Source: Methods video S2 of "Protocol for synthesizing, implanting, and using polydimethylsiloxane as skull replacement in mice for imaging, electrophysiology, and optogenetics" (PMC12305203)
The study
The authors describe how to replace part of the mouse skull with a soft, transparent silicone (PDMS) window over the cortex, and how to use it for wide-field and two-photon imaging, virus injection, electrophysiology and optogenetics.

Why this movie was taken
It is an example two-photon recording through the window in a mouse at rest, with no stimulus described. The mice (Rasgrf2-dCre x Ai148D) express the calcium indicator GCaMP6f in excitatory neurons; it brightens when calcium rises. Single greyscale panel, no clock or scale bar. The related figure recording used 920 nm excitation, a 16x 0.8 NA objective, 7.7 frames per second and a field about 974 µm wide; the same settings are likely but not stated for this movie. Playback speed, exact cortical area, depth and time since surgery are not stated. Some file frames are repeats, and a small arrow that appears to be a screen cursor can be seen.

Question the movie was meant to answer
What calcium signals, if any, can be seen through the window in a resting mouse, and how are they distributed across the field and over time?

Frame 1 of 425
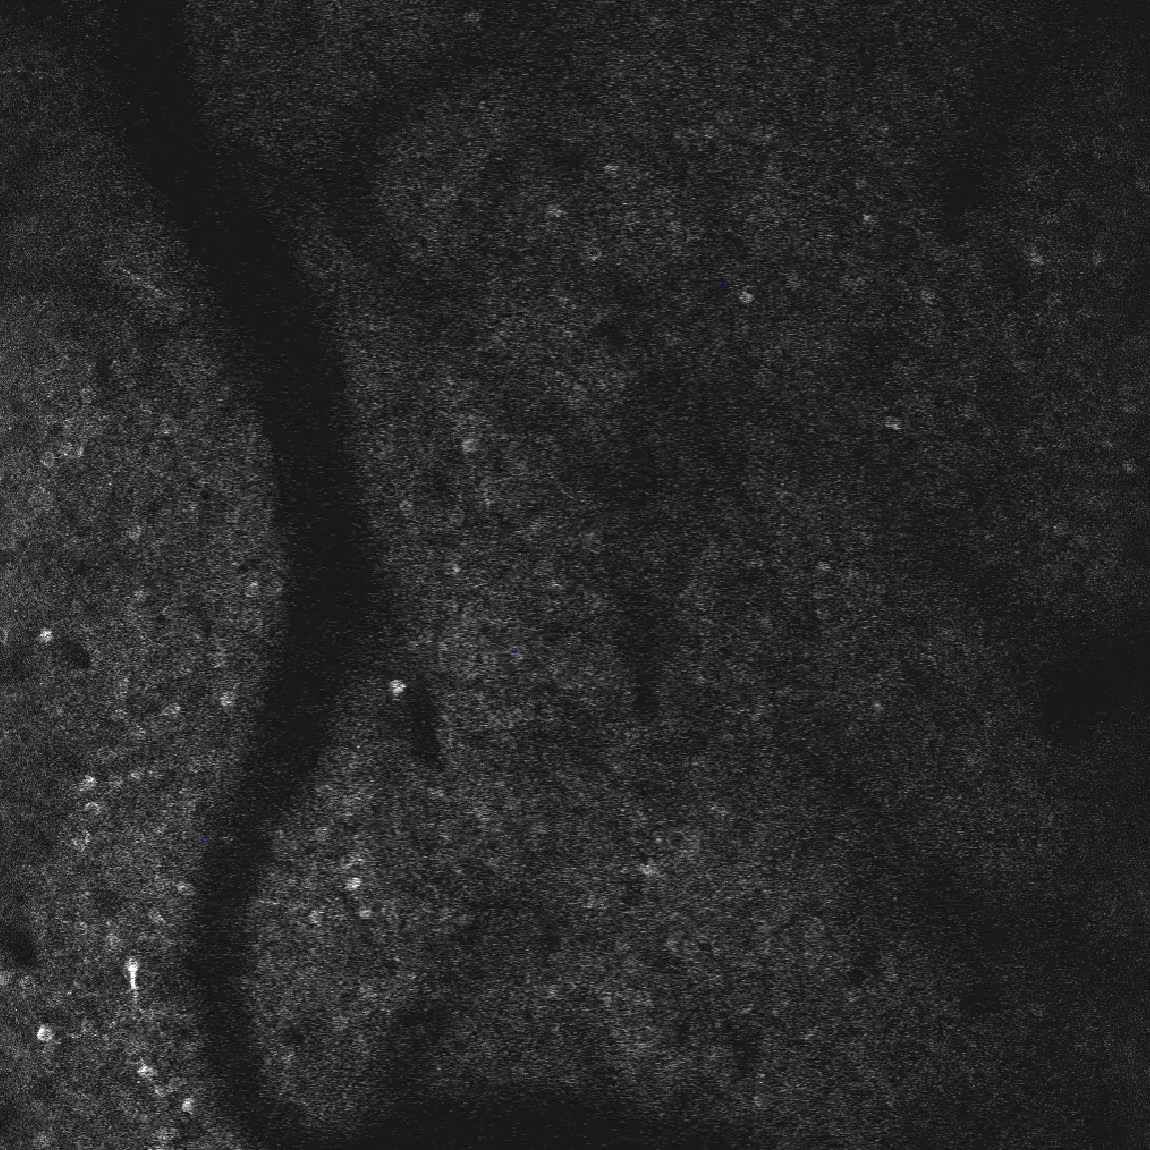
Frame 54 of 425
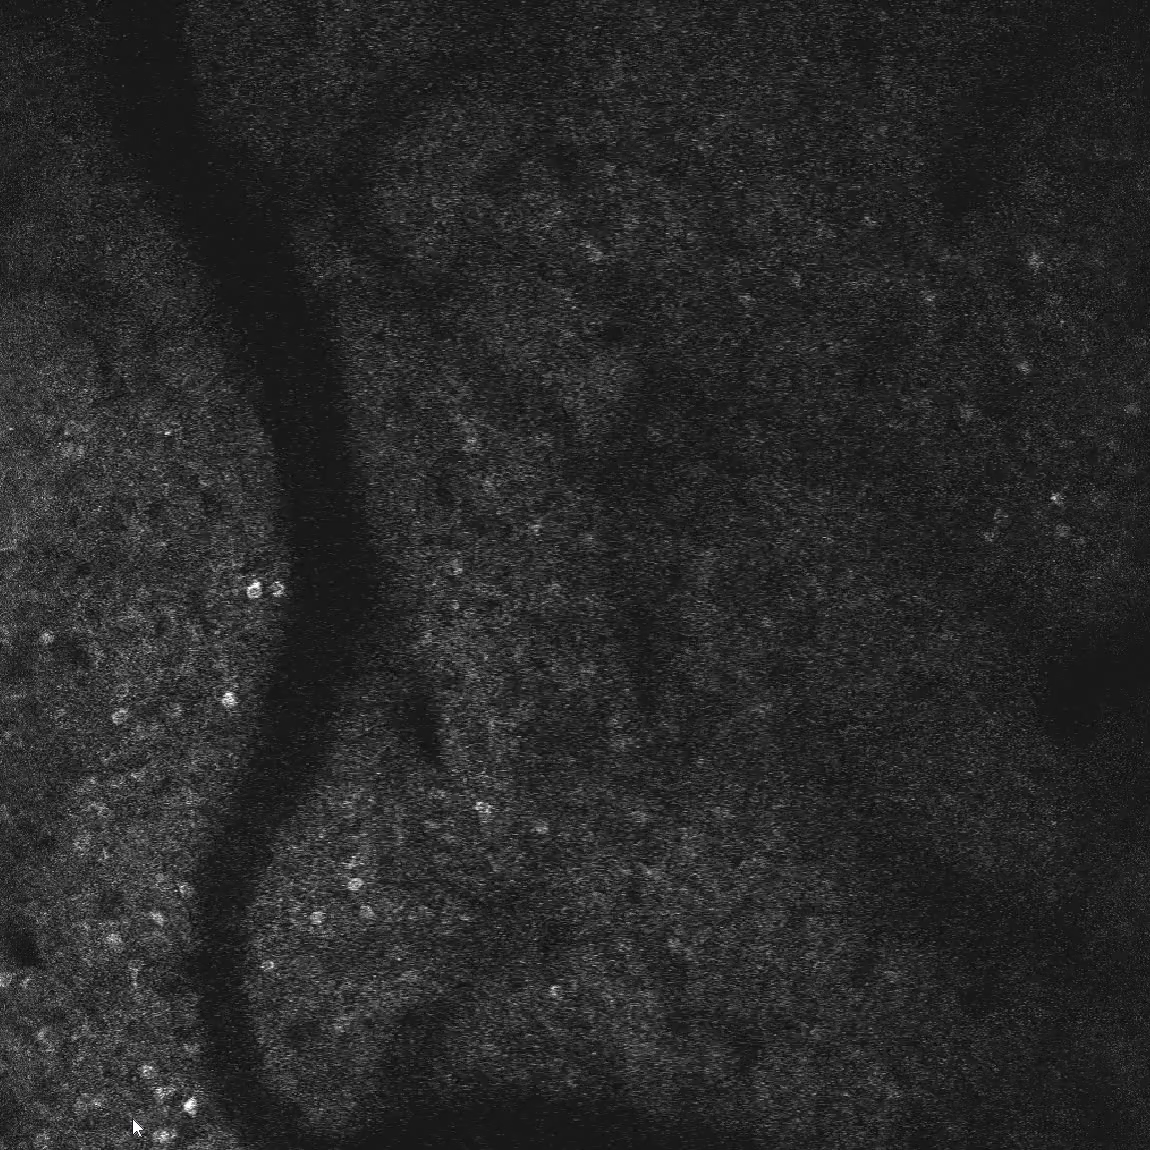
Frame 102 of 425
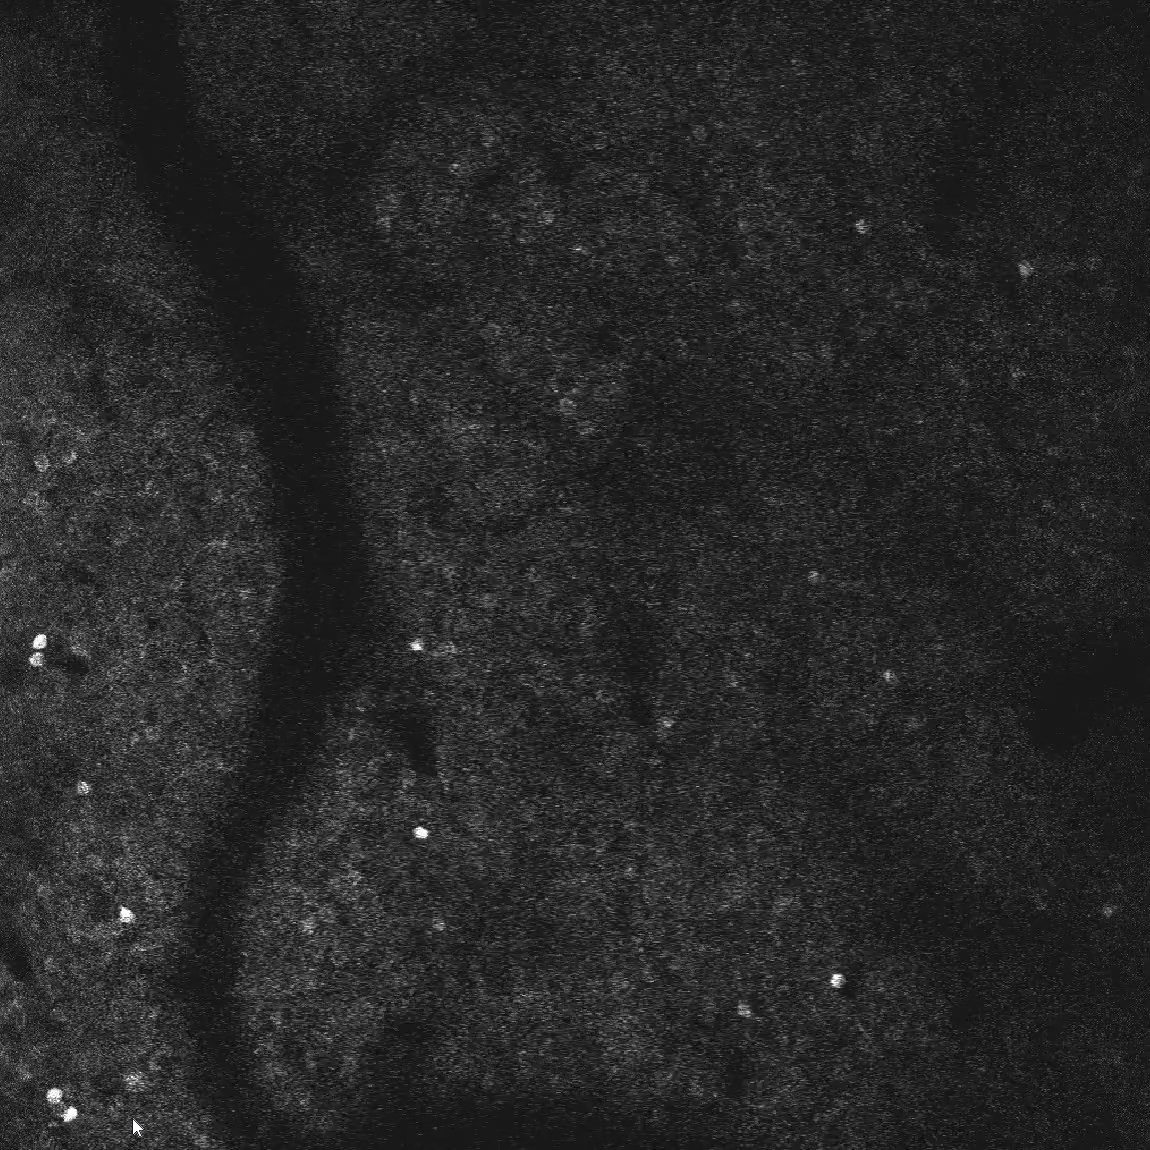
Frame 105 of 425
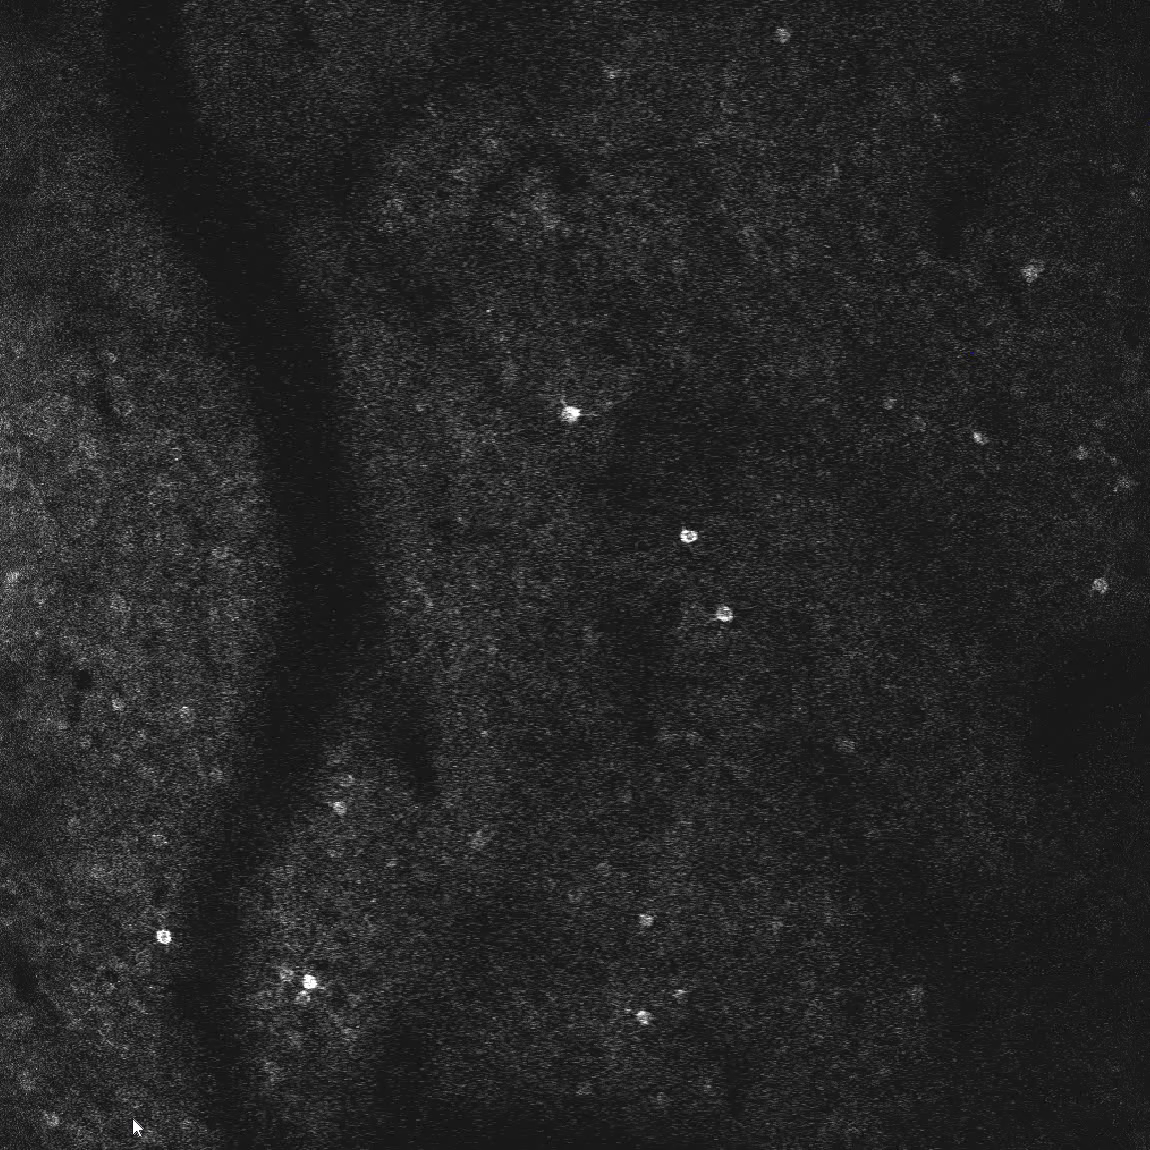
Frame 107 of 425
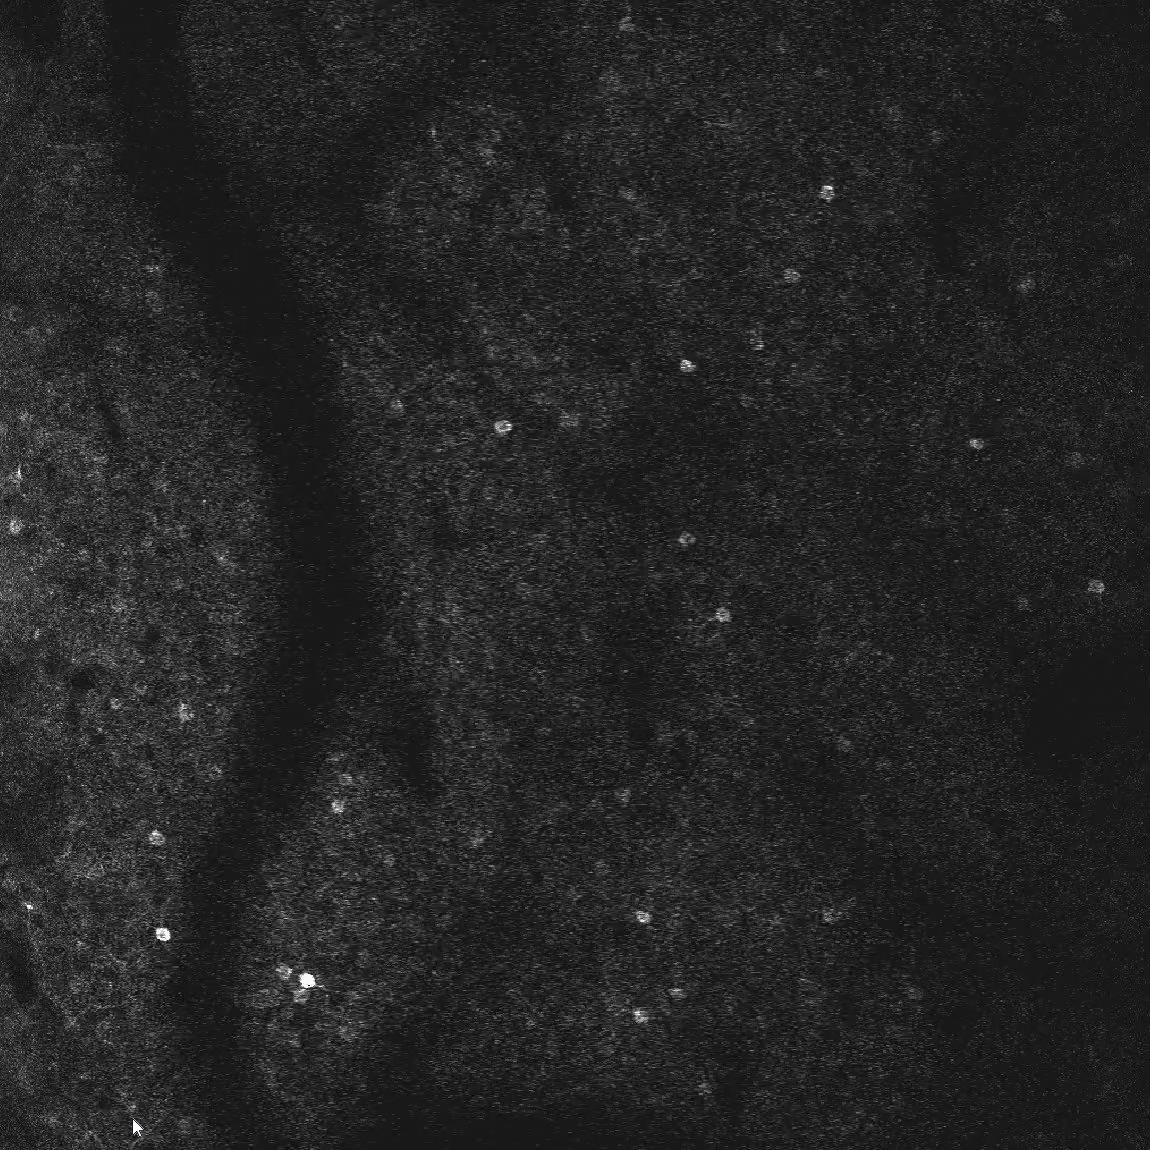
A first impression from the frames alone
A brief co-activation of many cells in steady tissue, several with lit dendrites. At frame 25 the soma bordering the large vessel and its counterpart across the vessel are near or past saturation. At least two brighter-side somata show radiating processes, and several far-side somata are bright. Most of these cells are dim in the displayed frames 13 and 37. The vessels, the faint process of the elongated cell and a steady soma across the vessel sit at the same places in all three frames, so tissue movement is an unlikely cause. The notes report no field-wide event and link the later swells at about 270-284 and 351-361 to movement. This is the best candidate for a small ensemble event without visible movement. Shared recurrent or arousal-related input could recruit such a group, with bursts loading the proximal dendrites. Chance overlap in a sparse population remains possible, and normally visible cells do not all rise.

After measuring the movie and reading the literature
Frame-25 'group flash' is mostly overlapping single-cell activity
Of 13 nerve cells that are bright at frame 25, only 4 switched on in that frame and 9 were already on, so this is not a sudden group flash, although a weak, slower rise in activity over the preceding second is possible.

Tests that cannot be run come first: there is no behaviour video, no reference stack and no second cellular movie, so cause is untested.

At frame 25 of this resting recording the cell hugging the large vessel and one across it are very bright, two or three cells on the brighter side have glowing processes, and several somata on the dim side stand out. That is in the pixels. The tissue is steady at that moment, by whole-field and block registration, so a focus change is unlikely.

It is not a sudden group event. Only 265 of 425 frames are distinct, and 25 and 26 are one image. Of 13 sites bright at frame 25, only 4 began there; 9 began at frames 19-23. Across 302 sites, 4 onsets fall at frame 25, against a mean of 4.6. No window of one to three distinct frames containing it passes correction, on the whole movie or on the quieter frames 1-100. The same test does flag frame 182 and 351-355, and detects 12 injected onsets; it would miss fewer than about ten.

Several measurements lean the other way. On frames 1-100 alone, the longer window 17-25 holds 39 onsets against a mean of 24.6, corrected p=0.025, though only at the lowest of three thresholds. Frame 23 has 21 active sites against an early mean of 12.3. Process-lit components share frames more often than expected (7 frames against 3.2, p=0.0125), mostly far apart. Five of 31 sites near the cluster are active at frame 25, seen in 3.4% of frames. A weak rise over about a second is therefore possible. It overlaps small sideways jitter of up to 3 um in frames 11-23, and activity tracks image motion across the movie (rho 0.47); arousal and residual motion artefact cannot be told apart.

The lit processes are ordinary here: 41 components in 33 of 235 stable frames, fading to a median 0.23 of peak by the next frame against 0.57 for somata (biased by peak selection). Faster dendritic kinetics is described in awake mouse cortex (PMC6974354). Burst firing is inferred, not shown.

Do the cells meet again? Up to 13 of 16 recur, no more than the 95th percentile of matched random sets.

The source paper calls these 'white sparks' and plots four cells' spontaneous traces. Spontaneous ensembles tested with this null are known (PMC8376248), as are movement-linked rises (PMC11136495). Nothing new is established.

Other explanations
(a) Weak, slower rise in activity over about frames 17-25 (about 0.8 s if frames are 7.7 Hz, inferred), linked to movement or arousal: about 30%. For: corrected p=0.025 on frames 1-100 at threshold 5, and frame 23 in the top 1.6% of early frames; jitter in frames 11-23; image motion correlates with active cells over the movie (rho 0.47 at lag 0, maximum 0.51 for lags 0-3, circular-shift null 95% 0.22). Against: absent at thresholds 8 and 12, corrected p=0.91 on the whole movie. Test needed but impossible: pupil, face or running record. Residual motion artefact is not separated from true activity.
(b) Small local ensemble recruited by shared input beside the vessel: about 7%. For: three neighbouring brighter-side cells rise over frames 23-25, 5 of 31 local sites active, and the left cluster lights again at 350-356. Against: local scan never exceeds the median movie-wide null maximum; the 16-site set recruits 13 around frames 190-191 and 11 at 351-355 but activity-matched random sets have maxima of 11 (median) and 13 (95%); near-pair test p=0.32. Fewer than about 10 synchronous extra cells cannot be excluded.
(c) Axial shift: about 3%. Against: typical alignment and correlation at frame 25. A reference stack, the decisive test, is not available.
(d) Duplicate frames and compression exaggerate the impression but do not make the cells: the left cluster's processes light again.

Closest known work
Nearest: PMC8376248 (passages opened): spontaneous and evoked ensembles in mouse L2/3 visual cortex, GCaMP6s/f, tested against circularly shifted activity. Same null and kind of recording; differs in having 5-minute sessions, repeats and significant ensembles, whereas this is one moment that fails the sharp-event test.
PMC6974354 (passages opened): soma and apical dendrite calcium strongly coupled in awake V1 L5 cells, with slower somatic rise and decay. Same: processes light with the soma and fade faster; differs: layer and compartment, high zoom.
PMC11136495 (passages opened): large populations coordinate with spontaneous movement/arousal. Same: activity tracks movement; differs: here only image motion is available.
PMC5504123 (only seen in search, not opened): calcium from backpropagating spikes in L5 basal dendrites.
Left as new: nothing established.

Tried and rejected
Duplicate removal; rigid registration (first attempt in a check failed on a library error); sign-flipped control for site detection (302 positive, 15 negative at z>6). Local scan at R=80/150 um, thresholds 5/8/12, windows 1-3. Set re-recruitment with circular-shift and matched controls, and motion-activity lag correlation. Injection power test and block shift. Early-only null, start frames of bright cells and process co-occurrence, run on review: these weakened a pure-chance reading, and its likelihood was lowered from 85% to 60%. Parts of checks (output cut), 14 and 15 (script errors) were rerun in 14, 20 and 21. Not possible: behaviour record, reference stack, repeat recording.

